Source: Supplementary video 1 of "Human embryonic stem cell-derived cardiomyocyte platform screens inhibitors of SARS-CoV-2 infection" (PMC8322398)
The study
The authors differentiate human embryonic stem cells (H9 line) into cardiomyocytes, using a protocol meant to give spontaneously contracting cells. They expose the cells to an HIV-1-based lentivirus that carries the SARS-CoV-2 spike protein and encodes GFP, and use this to test compounds aimed at host proteins linked to viral entry.

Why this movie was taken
It is a check on the condition of the cultures after virus exposure. This culture received 25 μL of spike-pseudotyped lentivirus, the lowest of three volumes filmed (25, 50 and 100 μL); companion movies show cells given a control VSV-G pseudotyped lentivirus and cells given no virus. No compound treatment is mentioned for this movie. It is a single-panel brightfield view with no fluorescence channel, so GFP is not shown and colours do not report any marker. The file has 326 frames; the frame interval, the time after infection and the scale are not stated, and no clock or scale bar is visible in the first and last frames.

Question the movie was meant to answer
What is the state of the cardiomyocyte culture after exposure to this virus, and is there any contractile activity, and if so, where and with what timing?

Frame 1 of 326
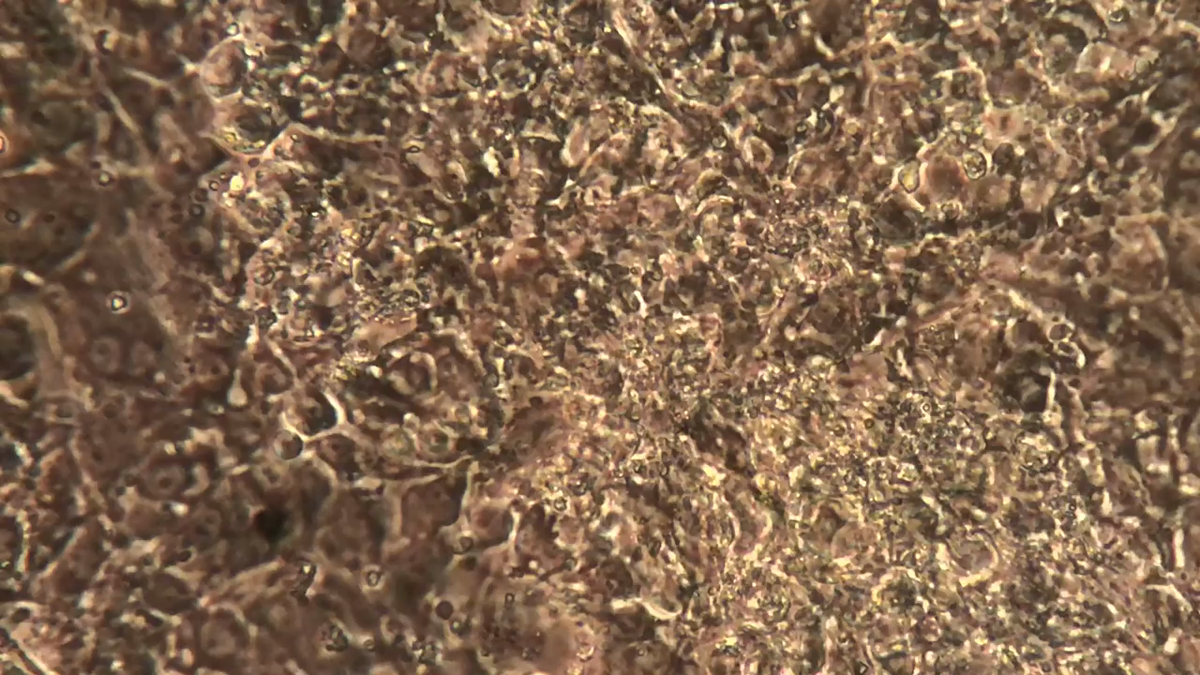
This is a sheet of cardiomyocytes derived from H9 stem cells, and the question is whether it still works as heart muscle after exposure to spike-pseudotyped lentivirus. In cells like these, spontaneous depolarisation opens L-type calcium channels, the entering calcium triggers release from the sarcoplasmic reticulum, and sarcomeres shorten; gap junctions pass the excitation on, so a coupled patch beats together. Spike is known to bind ACE2, with host proteases enabling membrane fusion. Such pseudoviruses normally deliver their GFP genome without spreading as SARS-CoV-2 would, so harm would more likely come from entry, spike-driven cell fusion or the preparation itself.

The culture is still attached and nearly continuous. Cells are crowded, probably several layers deep, across most of the field, and they give way on one side to flatter, thinner cells in which round, nucleus-like outlines can be made out. This unevenness is common in such differentiations, and the flat cells may be non-myocytes, though no marker confirms it. Small rounded, refractile bodies on the sheet are probably dead cells or debris, but they cannot be blamed on the virus without the uninfected culture. One still cannot reveal beating; that would appear as repeated, recoiling displacement of the dense patch, perhaps tugging passively on its thin neighbours.

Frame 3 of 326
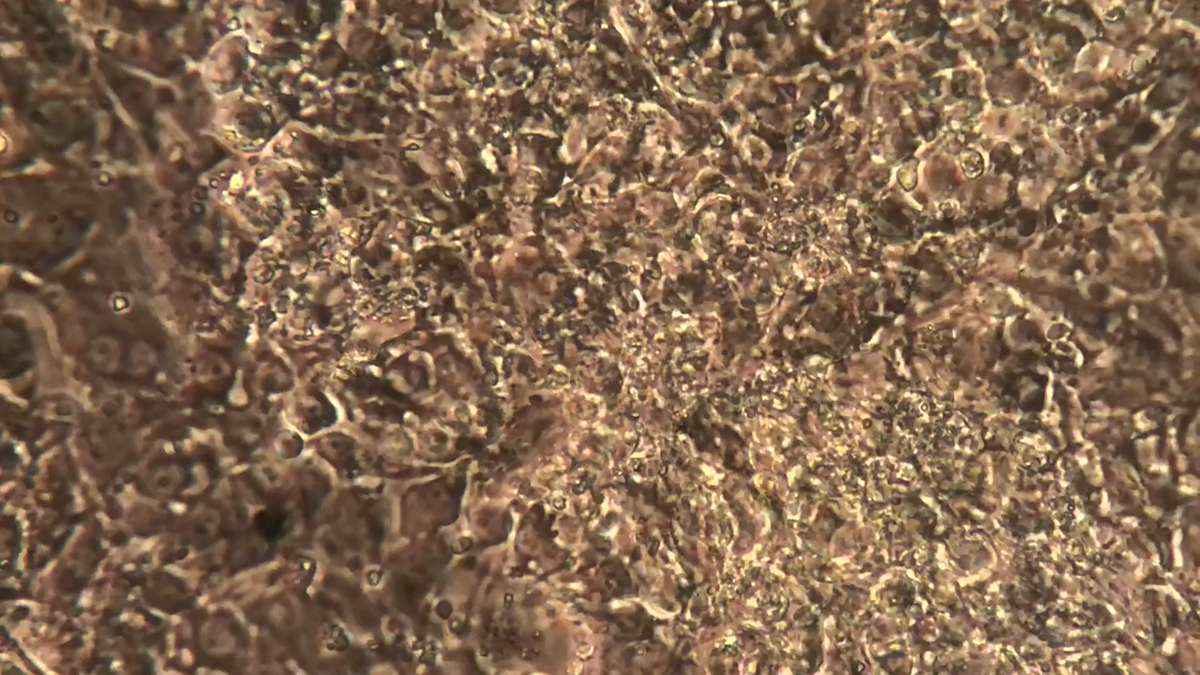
The sheet is already moving, in a way that fits the shortening phase of a beat. The club-shaped process at the patch margin edges inward while the spindle-like cell inside the patch shifts the opposite way, toward the margin, so the tissue between them shortens by about 1%. The thin cells with paired nucleus-like outlines barely move. A stage shift would carry everything the same way; neighbouring points drawing together is what shortening sarcomeres would do as calcium rises, pulling on attached cells through junctions and matrix. The very first frame is a little unstable, so the exact size is uncertain, and recoil has yet to be seen.

Cell borders and contacts are unchanged, with no new rounding, detachment or gaps. Motion inside the crowded patch, rather than only at its thin edge, suggests that the dense tissue itself takes part, though which cells generate the force cannot be read from displacement alone.

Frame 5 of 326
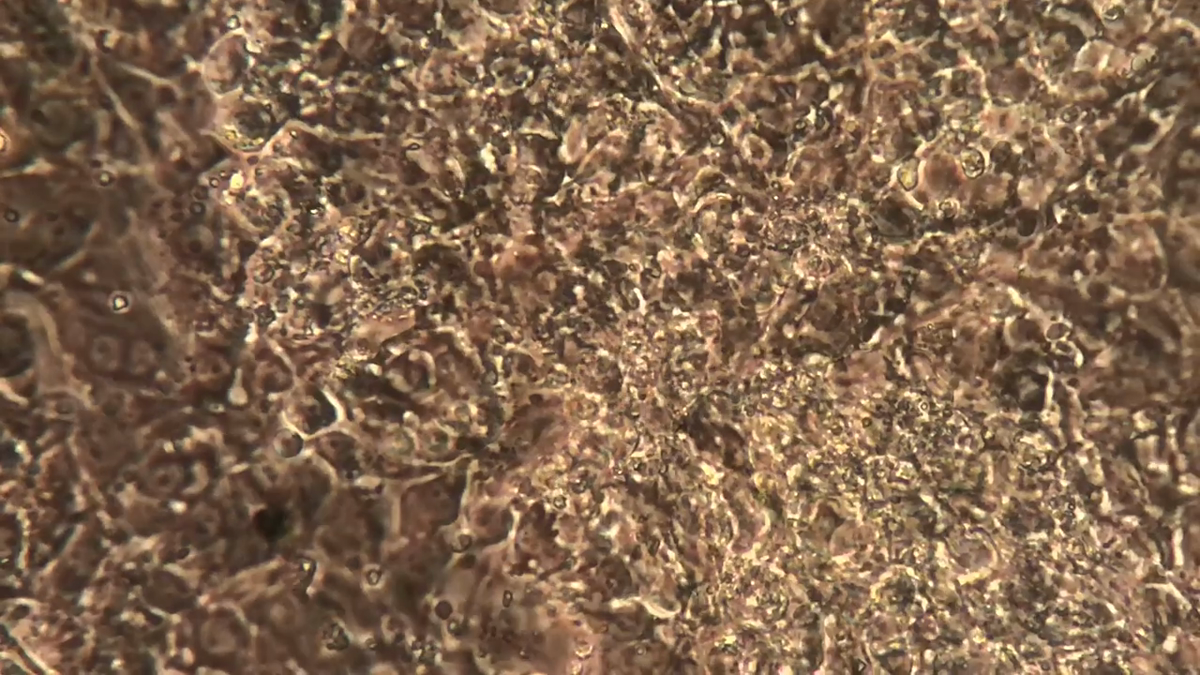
The tissue between the patch margin and the patch interior stays shortened, as expected near the peak of a twitch, when calcium is high and sarcomeres hold their force. The spindle-like cell reaches its position closest to the margin about one frame before this and now almost stops, and the club-shaped process is still displaced inward. The thin cells with paired nucleus-like outlines hardly change their distance from the patch, though they slide slightly along its edge. Slowing at an extreme is how a cyclic movement turns round, so the near-stillness here is probably the end of shortening rather than diastole or failure to beat.

The displacement is small, under a tenth of a nucleus width for most cells, which is why single frames look unchanged. Contacts remain intact and no cell newly rounds up.

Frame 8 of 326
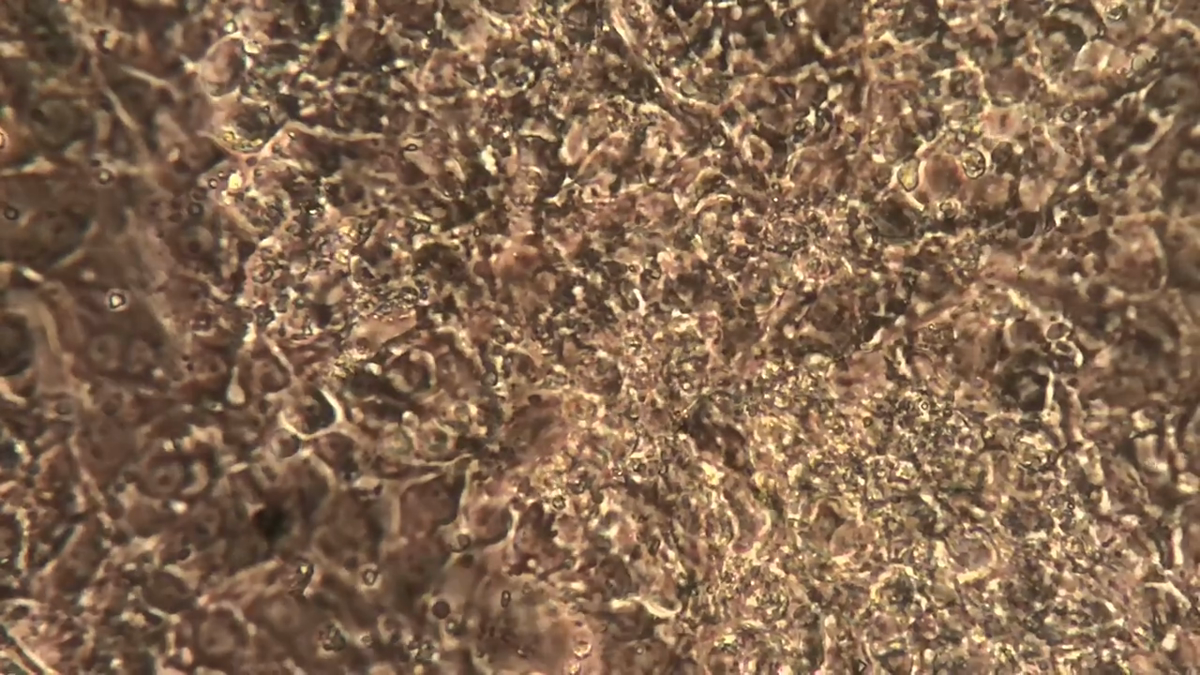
The sheet relaxes. The club-shaped process at the margin moves away from the patch, the thin cells with paired nucleus-like outlines follow by a smaller amount, and the spindle-like cell in the patch drifts back inward, so the stretch between margin and interior lengthens again by a little over 1%. This is the recoil expected as calcium is pumped back into the sarcoplasmic reticulum and elastic tissue pulls the cells apart again.

The refractile body over the thin cells travels the same way but farther than the nuclei beneath it. It therefore follows the tissue rather than drifting independently, but exaggerates the movement, perhaps because it is held only at one point or sits above the attached layer. Cell outlines are the better guide to how far the sheet is displaced.

No cell visibly detaches or newly rounds up.

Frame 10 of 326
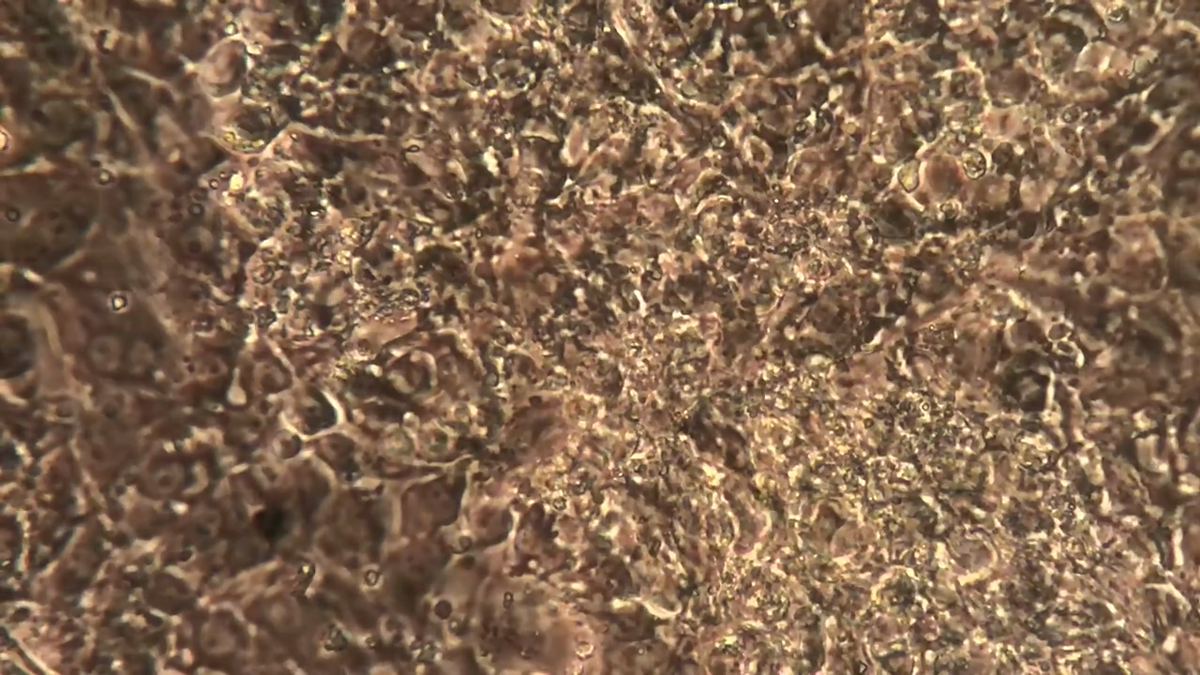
The next shortening begins, so the culture has now gone through nearly one full beat cycle in about nine to ten frames. The club-shaped process and the refractile body turn back toward the patch, the paired nucleus-like outlines follow, and the spindle-like cell in the patch has returned close to its starting position. Shortening, a brief hold, recoil and renewed shortening are what spontaneously firing myocytes would produce, with pacemaking depolarisation triggering the next calcium transient soon after relaxation.

Because the patch interior and the margin move on different schedules, fluid rocking of loose bodies or vibration of the dish does not explain the motion. One cycle cannot establish regularity, and without a frame interval it gives no rate.

Contacts look unchanged, and no cell newly rounds up or detaches.

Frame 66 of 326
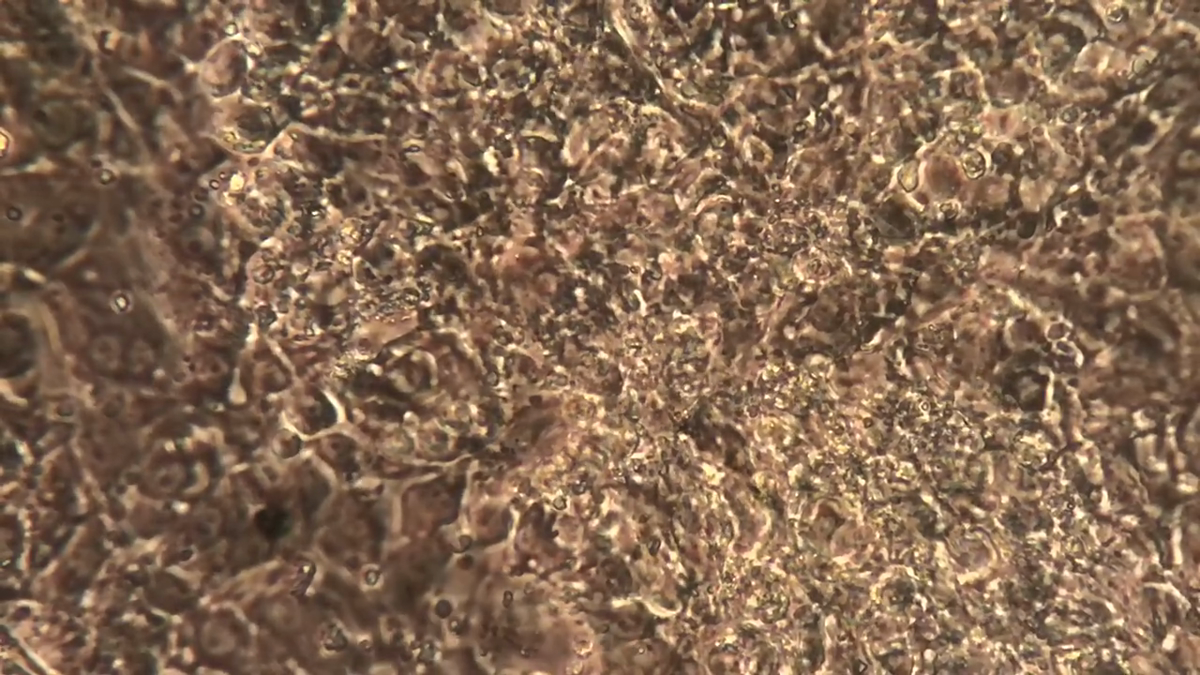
The culture is beating regularly, and the whole visible sheet takes part. About six more cycles have passed, each near 9.4 frames. In the latest, the margin and the spindle-like cell in the patch draw closest around frame 60 and are farthest apart around frame 65, and at this frame they start to shorten again. The stretch between them changes length by about 2% per beat, which fits myocytes shortening as calcium rises and lengthening as it is pumped back into the sarcoplasmic reticulum.

The movement is small, roughly 5 to 15% of a nucleus width, but repeats far more precisely than the tracking scatter. The patch interior moves at least as much as the thin cells, and neighbouring regions move in different directions and at different times. Stage vibration would carry them together, so contraction is the best explanation; the rate cannot be given without a frame interval.

The patch margin, cell borders and contacts match the earlier state, with no clear new rounding, gaps or detachment.

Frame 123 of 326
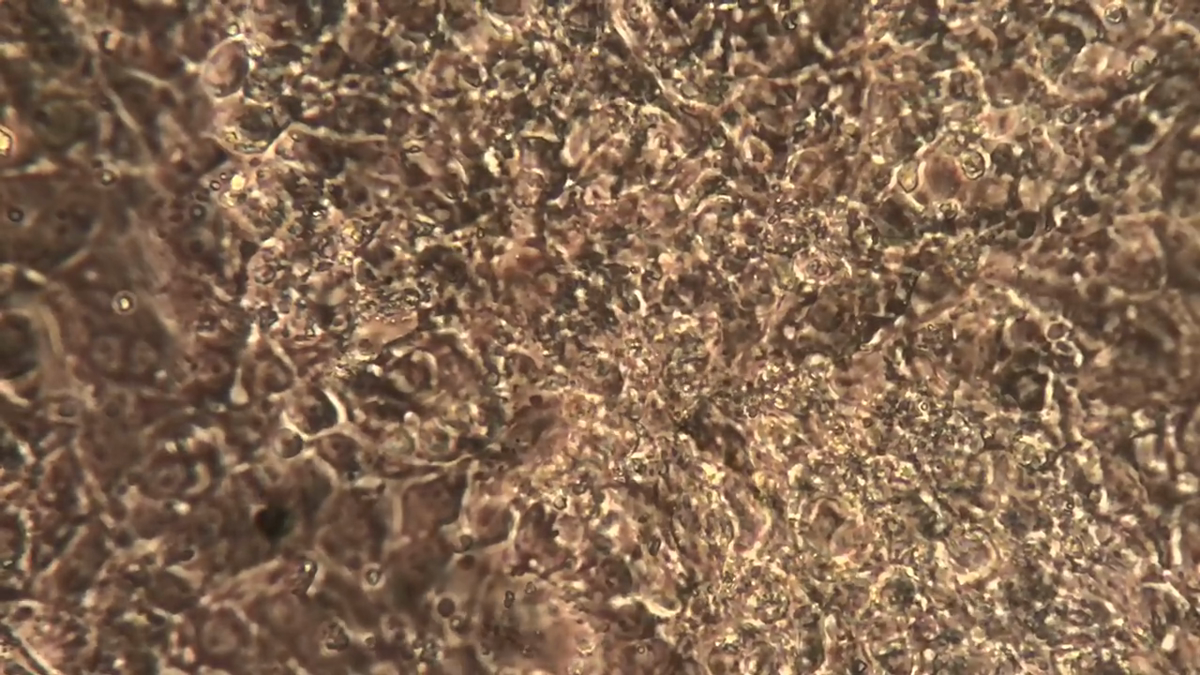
The beat continues unchanged through another six cycles, still close to 9.4 frames apart, so one pacemaking rhythm probably governs the sheet through electrical coupling. In the latest cycle the margin and patch interior draw together by about frame 116 to 117, separate by about 122, and are shortening again at this frame.

The regions do not move as one. The club-shaped process, the bright branched border and the spindle-like cell inside the patch all move as much as or more than the paired nucleus-like outlines of the thin cells. The margin and thin edge make their quick inward step first; the upper-middle patch makes its fastest movement, in the reverse direction, about two frames later. Such a lag could reflect excitation reaching the regions in turn or a slower elastic response of passive tissue, and motion alone does not separate these. Either way it is not rigid vibration.

Cell borders and contacts persist, with no clear new rounding, gaps or detachment.

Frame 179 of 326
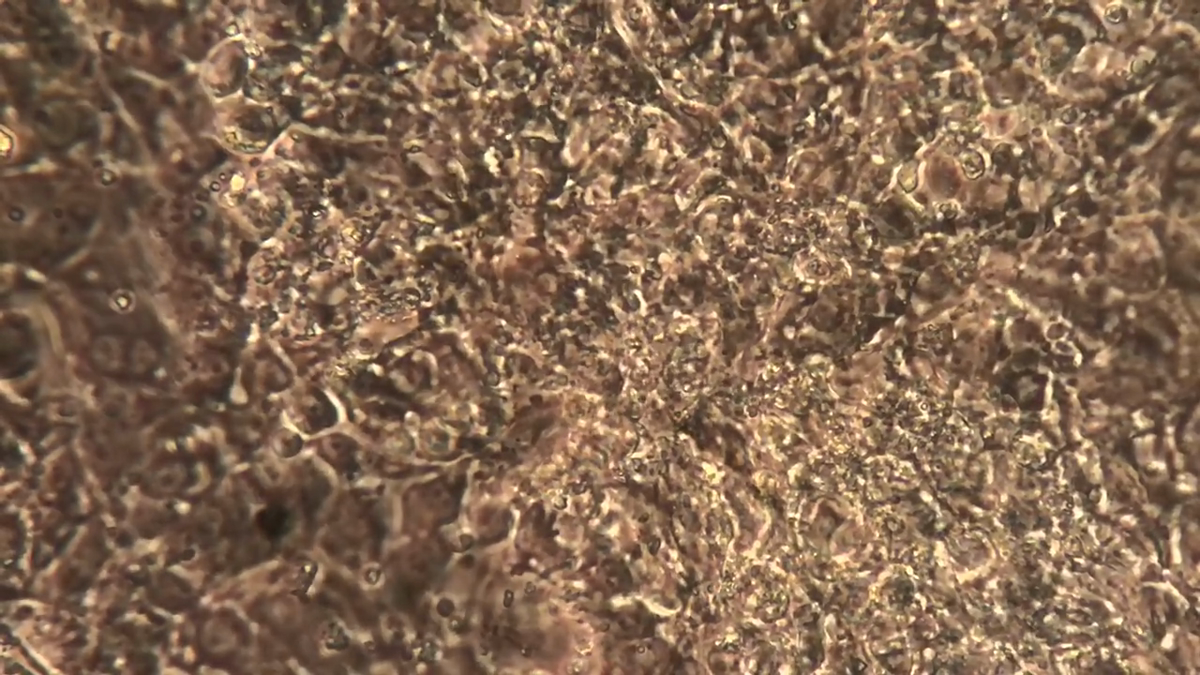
The sheet keeps beating at the same interval, with six further cycles and no sign of fading or missed beats. In the latest one, the margin and patch interior are closest around frame 173 and fully separated again by this frame, which therefore falls at the lengthened end of the cycle, just before the next shortening. Within the dense patch, the spindle-like cell moves by nearly a tenth of a nucleus width each beat, and the granular cluster beside it moves with it. Their mutual spacing stays almost constant because they ride together, not because the patch is still.

The change in spacing appears over longer stretches, between the margin and the interior and between different parts of the patch. That fits groups of myocytes shortening and dragging stiffer or passive neighbours, but which groups generate force remains unknown.

No clear new rounding, gaps or detachment appears, so the culture shows no acute structural decline.

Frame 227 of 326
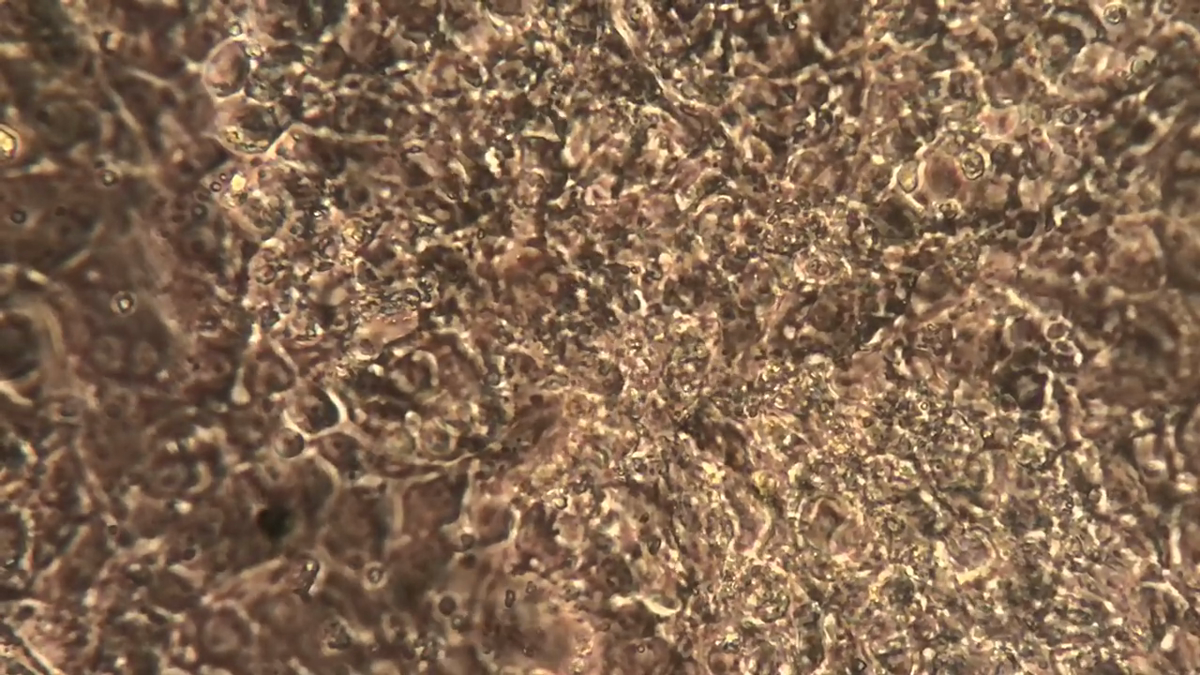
The rhythm holds through five more beats, without strengthening, weakening or losing synchrony. Margin and patch interior were farthest apart a frame before this one and are now shortening, with the club-shaped process moving inward and the spindle-like cell at its most distant point from the margin, about to reverse.

The paired nucleus-like outlines lie slightly nearer the patch than in the previous note, partly because that frame caught the lengthened end of the cycle and this one catches shortening. The rest is a slow, even shrinkage of the whole image toward its centre, which is optical and fades toward the middle of the field for that reason. The offset therefore says nothing about whether myocytes inside or beyond the thin edge pull harder.

The dense patch moves as much as its surroundings, so it is not a stiff, silent anchor. Borders and contacts persist without clear new rounding or gaps.

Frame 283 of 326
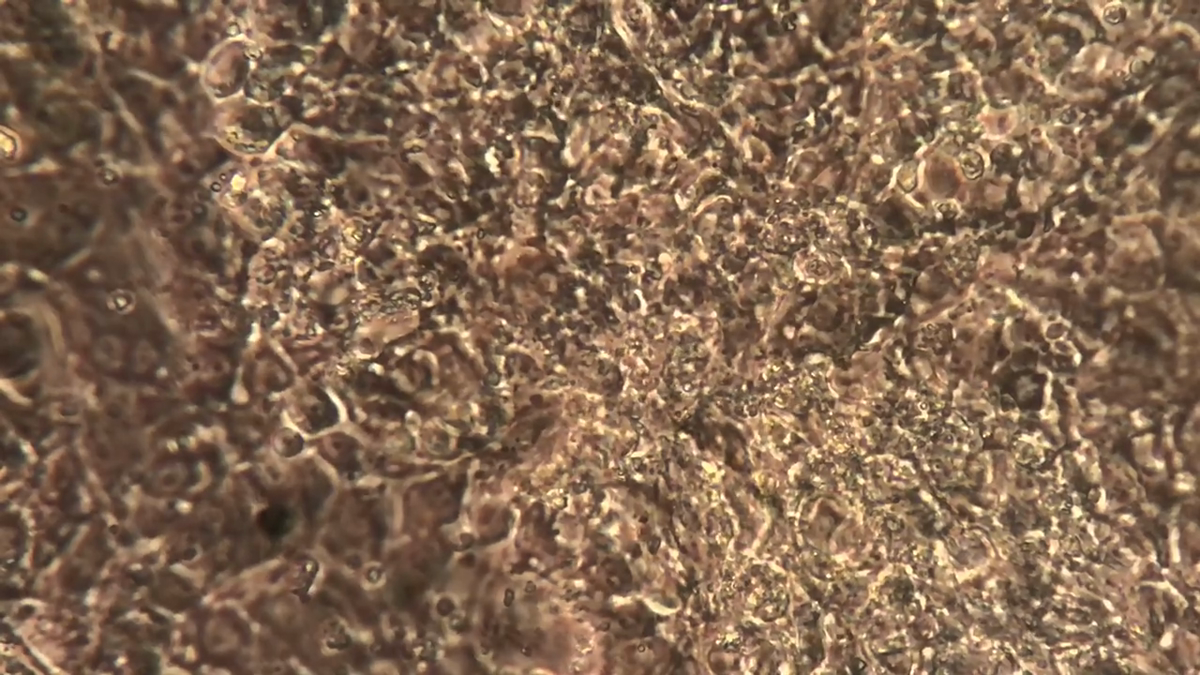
The culture beats on through six more cycles of the same length. Margin and patch interior were closest around frame 277 and farthest apart around 282, and this frame begins the next shortening. The spindle-like cell and the granular cluster in the dense patch again shift together by about a tenth of a nucleus width, so this tissue continues to move with each beat.

The refractile body over the thin cells now lies farther from the patch, but the paired nucleus-like outlines beneath it do not. Part of its offset is cycle phase; the remainder is probably the loosely held body slipping on the surface, so it does not show the sheet retracting or relaxing.

Steady timing and unchanged excursion mean that pacemaking, coupling and contraction are all still working over this stretch. Displacement cannot show whether calcium handling or the action potential is normal. Cell contacts persist, with no clear new rounding, gaps or detachment.

